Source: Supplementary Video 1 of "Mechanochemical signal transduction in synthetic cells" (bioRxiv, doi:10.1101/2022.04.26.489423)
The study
The authors build DNA origami signalling units (DOSUs), hollow DNA cylinders carrying cholesterol tags meant to anchor them in lipid membranes, add them to cell-sized giant unilamellar vesicles (GUVs), and test whether they can work as membrane-spanning parts for synthetic cells. No living cells are involved.

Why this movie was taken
It follows single GUVs over time, alongside population measurements made at separate time points, to test how the membrane behaves towards a small dye when DOSUs are present. The GUVs were loaded with 50 µM of a membrane-impermeable dye (Atto488-NHS ester, excited at 488 nm); DOSUs labelled with Atto647 and incubated with cholesterol-tagged DNA are on the GUVs. The video caption does not state the colours; from the labels used, red should be the DOSUs and green the dye. Single-panel confocal time lapse, opening with a text card. A clock is printed in the frames, apparently min:s, reading 09:30 in the last frame; the frame interval is not given. Scale bar 10 µm. No control without DOSUs is shown in this file.

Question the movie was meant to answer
Does the dye signal inside and outside the GUVs change over the recording, and if so when, and is it alike in each vesicle?

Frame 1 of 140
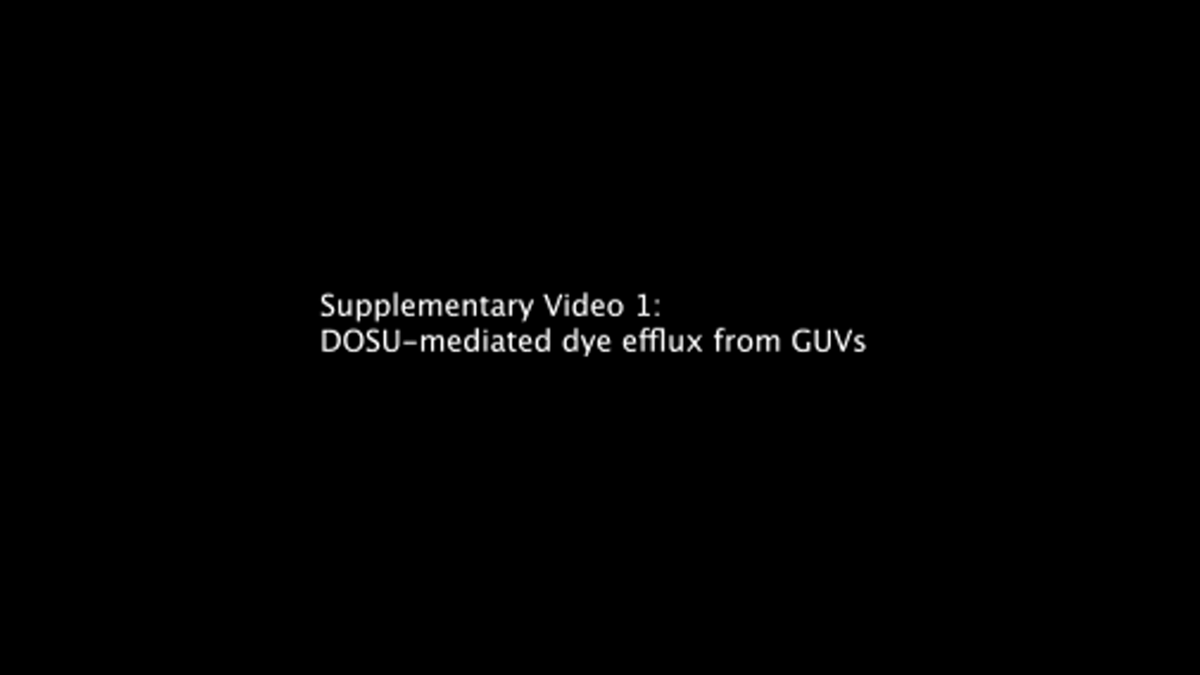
The system is a stripped-down cell: a giant unilamellar vesicle, whose single lipid bilayer encloses a water-filled lumen loaded with 50 µM Atto488 dye. The dye cannot readily cross the bilayer's oily core, so an intact membrane should hold it inside. The added part is the DOSU, a hollow DNA cylinder labelled with Atto647. DNA is highly charged and would not enter lipid unaided, so its cholesterol tags are meant to pay that energy cost and anchor it. If a DOSU spans the bilayer, its bore should let dye diffuse down its gradient into the surrounding medium, with no energy supply needed. A DOSU lying flat on the surface would also label the membrane without conducting, so Atto647 at the rim would show binding, not insertion.

The experiment asks whether each lumen loses dye, when, and how uniformly. Gradual loss would fit a few stable pores, probably faster in small vesicles or those with more pores; abrupt loss would suggest rupture or a large defect. Bleaching could also dim the lumen, and no DOSU-free control is shown.

The state of the vesicles is still unknown: this frame is only a title card, and its "DOSU-mediated dye efflux" is the authors' conclusion, not yet evidence.

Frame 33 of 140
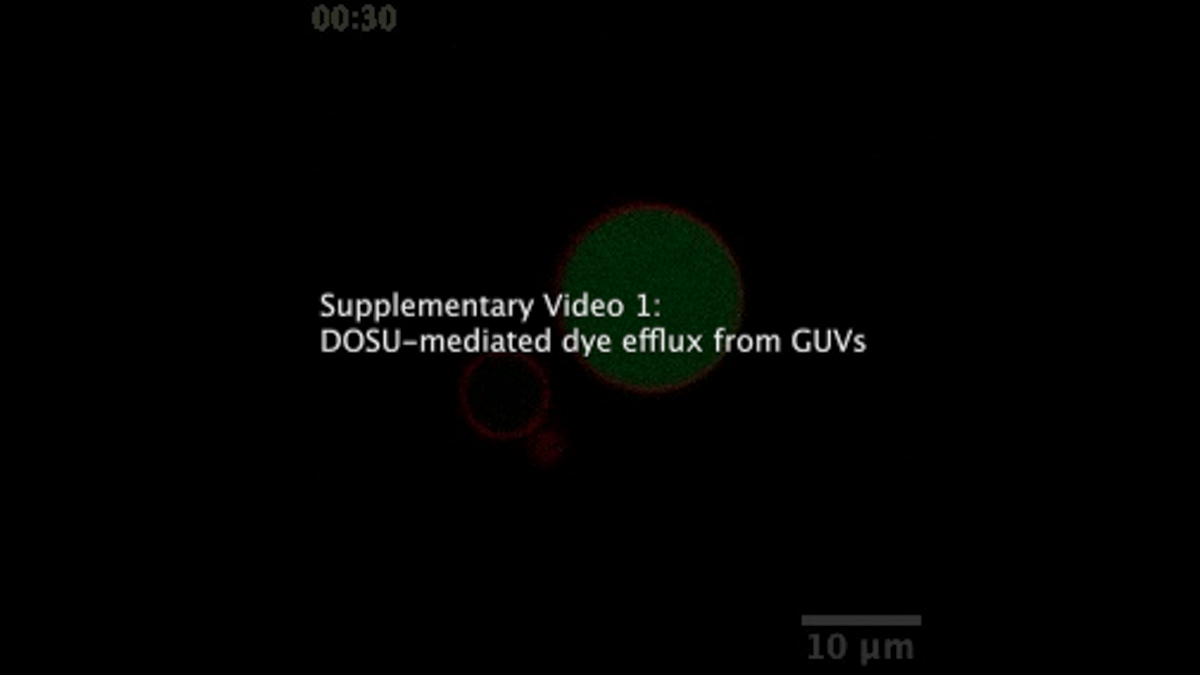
Two vesicles carrying DOSUs are already in opposite states at 00:30. Atto647 marks the rim of both, so the DNA cylinders have bound each membrane. Yet the larger GUV, about 15 µm across, holds Atto488 evenly throughout its lumen, while its neighbour of about 7 µm is almost as dark inside as the medium. Bound DOSUs are therefore not enough to empty a vesicle by this time; the larger membrane may have few or no conducting cylinders, may have opened only recently, or may be leaking too slowly to tell yet. With another DNA pore, adsorption to GUVs was immediate but perforation followed only after a lag (PMC5036142).

The smaller vesicle could have drained before recording, helped by its roughly twofold greater surface-to-volume ratio, but it may never have been loaded well. Its smooth, round rim argues against present collapse, though a transient defect could have resealed. The small DOSU-rich body beside it is probably a tiny or out-of-focus vesicle, or an aggregate.

No efflux has been seen yet, and because the title is still fading, brightening in the next frames would not mean dye gain.

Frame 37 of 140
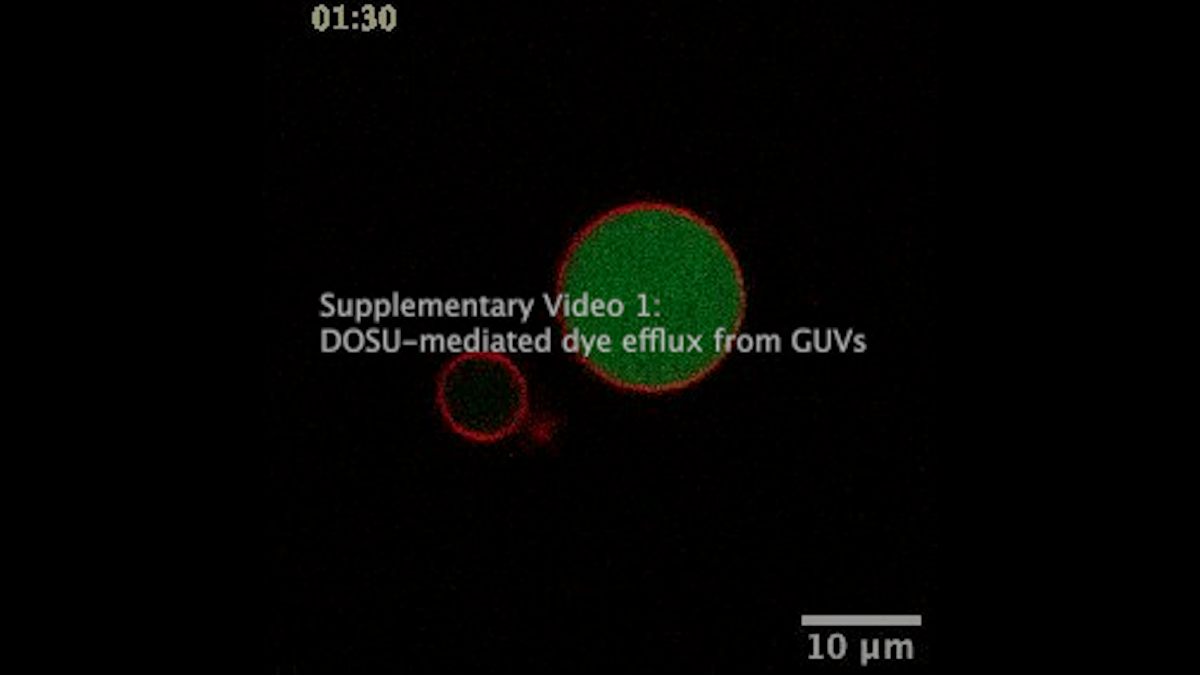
The larger GUV is already losing dye between 00:30 and 01:30, although the fade-in hides it. Both labels brighten as the title fades, but the lumen gains only about 2.2-fold while the scale bar, which fades in with the picture, gains about threefold. The Atto647 rims rise in step with the bar, so the lag belongs to Atto488: relative to the fade, the lumen drops by roughly a quarter in this minute. Its bilayer stays round, full-sized and coated with DOSUs, so this is a steady leak or bleaching rather than a large defect. The lumen stays even because a small dye crosses 15 µm within about a second, much faster than it is lost, so escape through a few pores dims the whole lumen together rather than leaving a dark patch near the rim.

The smaller GUV stays round, coated and dye-poor. Its lumen looks faintly above the medium, so some Atto488 probably remains, as partial drainage or poor loading would leave. It has drifted about 2 µm, within the range of Brownian motion, while the larger vesicle stays put, perhaps settled on the glass. The DOSU-rich body stays close but shifts around its rim, suggesting loose attachment or chance proximity.

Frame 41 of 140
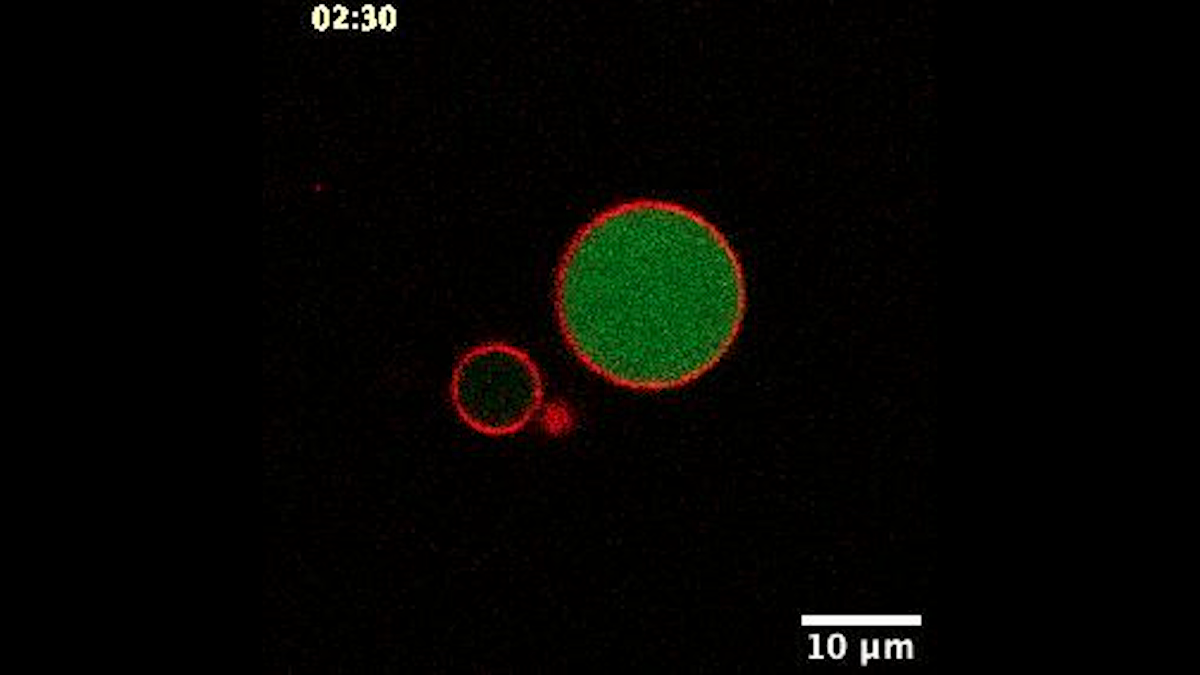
The larger GUV keeps losing dye at about the same pace. From 01:30 to 02:30 the scale bar brightens by more than half as the fade-in ends, and the DOSU-coated rims brighten at least as much, but the Atto488 lumen rises by only about a quarter. Allowing for the fade, the lumen has lost roughly a fifth of its signal in this minute and over two fifths since 00:30. Conducting DOSUs or another slow leak would do this, and bleaching could too. The membrane stays round, the vesicle keeps its diameter, and the remaining dye is uniform, which argues against rupture. The picture is now at full brightness, so later loss can be read directly.

The smaller GUV keeps its faint lumen and intact coat, so it shows no refilling or further clear drainage. It and the DOSU-rich body have drifted together by over 1 µm with their spacing kept, which makes attachment more likely than chance proximity. The body's stronger Atto647 signal probably reflects movement into focus rather than new DOSU binding.

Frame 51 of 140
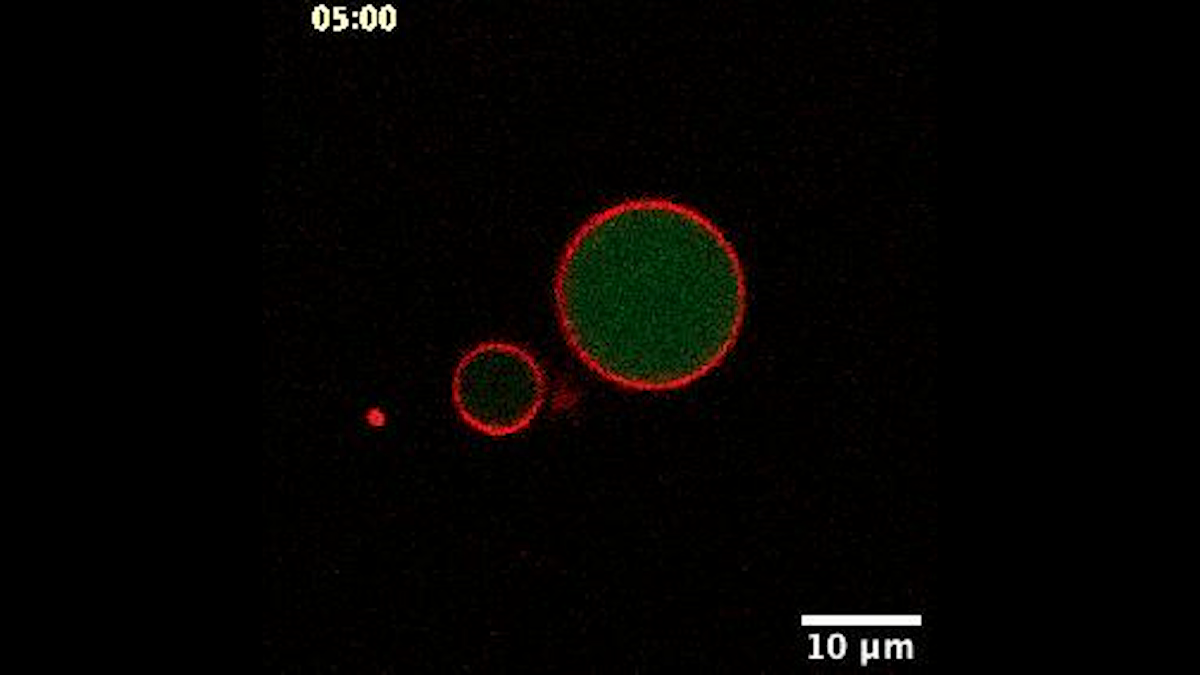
The larger GUV continues to lose its Atto488 signal, now without the fade-in to mask it: its lumen dims step by step from 02:30 and is roughly half as bright by 05:00. The fall is gradual and even throughout the lumen, while the vesicle keeps its diameter and DOSU coat, as expected if dye escapes through small, persistent openings rather than a rupture. If DOSU bores are those openings, simple diffusion suggests that some tens of open pores several nanometres wide would give this rate, so only a minority of the bound cylinders need conduct. The medium stays dark, probably because escaping dye is diluted at once.

Bleaching remains possible. The smaller GUV's faint lumen does not dim under the same illumination, which argues mildly against it, but that signal may be background rather than dye. It is not free dye equilibrated with the medium, because the medium is darker.

The DOSU-rich body comes into focus at 04:00 and 04:30 as a hollow ring about 3 µm wide against the smaller GUV, so it is a tiny, dye-poor vesicle, not an aggregate. Compact DOSU-bright particles also appear briefly in the medium at 03:00, 04:00 and 05:00, probably free clusters or very small coated vesicles drifting through the focal plane.

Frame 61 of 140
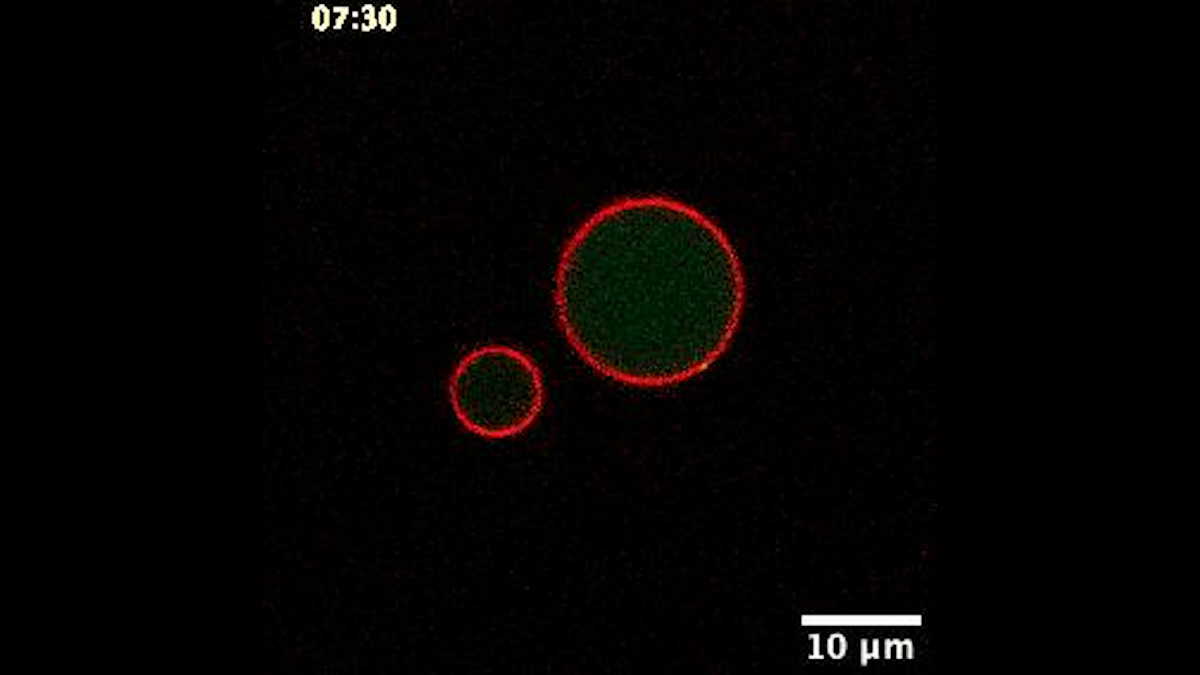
The larger GUV keeps losing Atto488 signal without a jump. Its lumen falls to about 60% of its 05:00 level by 07:30, still well above that of the smaller GUV. Measured above the smaller GUV's faint lumen, it has lost about three fifths in this 2.5 min, almost the same fraction as in the previous 2.5 min. Such equal fractional losses suit first-order leakage: a nearly constant set of openings passes less dye as the gradient shrinks. Other DNA pores filled GUVs with roughly exponential kinetics (PMC5036142). Bleaching can follow the same curve, so the timing alone does not identify DOSU pores. The undimmed DOSU rim and almost unchanged diameter argue against focus drift or collapse as the cause.

The smaller GUV remains dim, with no clear further loss. The tiny vesicle shows its hollow ring again at 06:30, stays beside the smaller GUV until 07:00, then is gone at 07:30; it probably left the focal plane, though detachment is possible. From 06:30 a spot carrying both labels appears at different sites along the larger GUV's rim, probably a mobile membrane-bound cluster or dye-holding small vesicle rather than a visible pore.

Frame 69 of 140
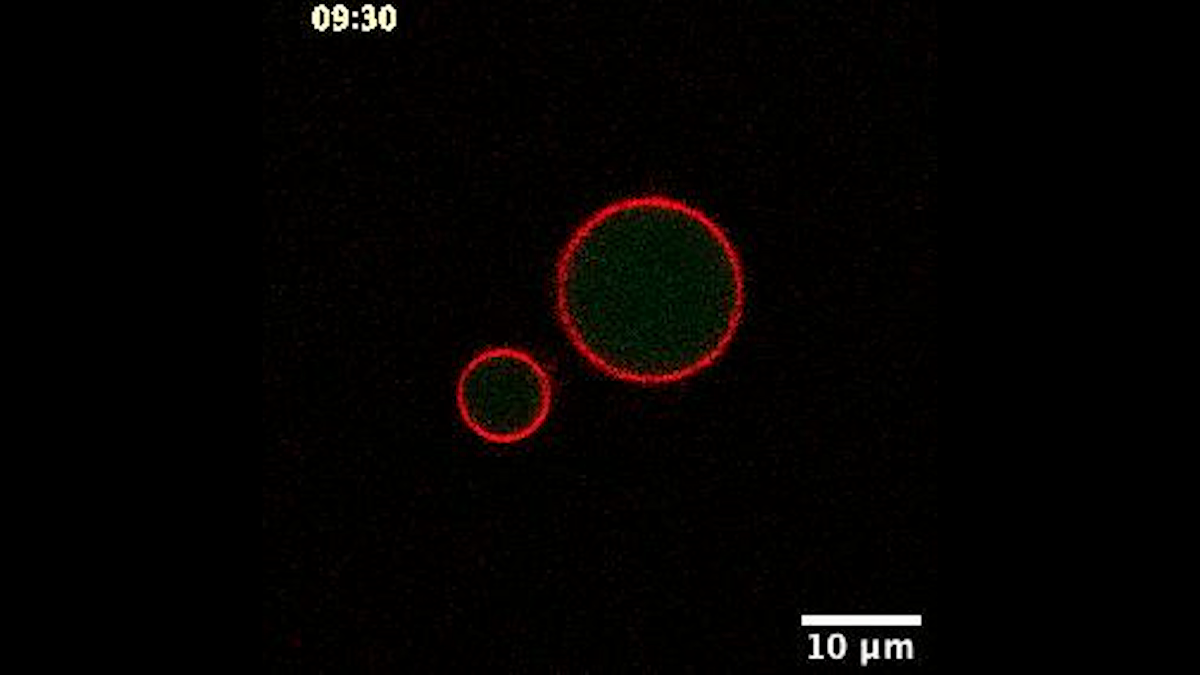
The larger GUV is still losing its last visible dye: its Atto488 lumen dims by only about a quarter more between 07:30 and 09:30, ending about 30% brighter than the faint lumen of the smaller GUV. Yet the excess over that faint level still falls by more than half in these 2 min, so the fractional rate has not slowed; only the absolute loss has. This fits leakage through lasting openings, because outflow falls as the concentration difference shrinks, though bleaching would also taper as fluorescent dye runs out. The bilayer stays round, within a few per cent of its starting size and DOSU-coated throughout, so the vesicle has lost signal without bursting.

Both lumens remain brighter than the medium. The residue may be dye still leaving, dye bound inside, or detection background. The smaller GUV shows no clear loss, so only one vesicle's decline has been recorded.

The two-label spot leaves the larger GUV's rim by 08:00 while dimming continues, which supports a mobile cluster over the leak site itself. The tiny vesicle does not return clearly into focus.

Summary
Each GUV is a minimal cell: a bilayer encloses Atto488 dye that cannot readily cross lipid. DOSUs bind through cholesterol tags, and any whose bore spans the bilayer should let dye diffuse down its gradient without an energy supply. DOSUs already coat two GUVs at 00:30. The larger, about 15 µm across, is full of dye, while its 7 µm neighbour is nearly empty. The fade-in masks the first losses, but relative to it the larger lumen is already dimming between 00:30 and 01:30 and has lost over two fifths by 02:30. It then dims evenly to half its 02:30 level by 05:00 and to about 30% by 07:30, and at 09:30 it is nearing the smaller GUV's faint level. Its membrane stays round, nearly full-sized and DOSU-coated, so rupture is unlikely. The decline is close to first order throughout, with a half-time near 2 min, which fits lasting pores through which outflow weakens as the gradient shrinks. Bleaching could follow the same curve. The smaller GUV stays dim and intact throughout, and a tiny vesicle beside it is lost from view by 07:30.

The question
The movie answers partly. The Atto488 signal inside the larger GUV falls gradually from the first minute (frames 33 to 37, once the fade-in is allowed for), and visibly from 02:30 (frame 41) through 05:00 and 07:30 (frames 51 and 61), with a small further loss by 09:30 (frame 69). Its true onset was probably before recording or is uncertain, because no steady level is seen first. The bright lumen returning after frame 70 is a replay of the same recording, not refilling. The signal outside does not visibly rise, as expected if escaping dye is diluted in a large volume. The vesicles are not alike: the smaller one is dim from the start and shows no clear decline. DOSU-mediated efflux is plausible but unproven, since there is no DOSU-free or bleaching control and only one vesicle is seen losing signal.

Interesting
1. The two GUVs carry similar DOSU coats but begin with very different dye loads. Bound DOSU may poorly predict conducting DOSU, or the smaller GUV drained earlier or loaded badly; with another DNA pore, perforation lagged behind adsorption (PMC5036142). The difference is certain, its cause is not. Imaging many GUVs before and after DOSU addition, and relating leak rate to size and rim Atto647, would test this.

2. The larger lumen approaches the smaller one's faint level, which holds steady for 7 min and stays above the medium. Free dye in a leaky vesicle should match the outside, and sealed dye should bleach with its neighbour, so this residue may be bound dye, since an NHS ester could react with any available amines, or background. I am sure of the residue, not its cause. Bleaching a patch of lumen and watching recovery would show whether the dye is free, and dye-free GUVs would measure background.

3. A two-label spot appears at different sites along the larger GUV's rim from 06:30 and is gone by 08:00. It may be a DOSU cluster or a dye-holding small vesicle; I am unsure. DOSU particles passing through the medium do not show the same strong dye signal. Faster three-dimensional imaging with a lipid marker could distinguish them.

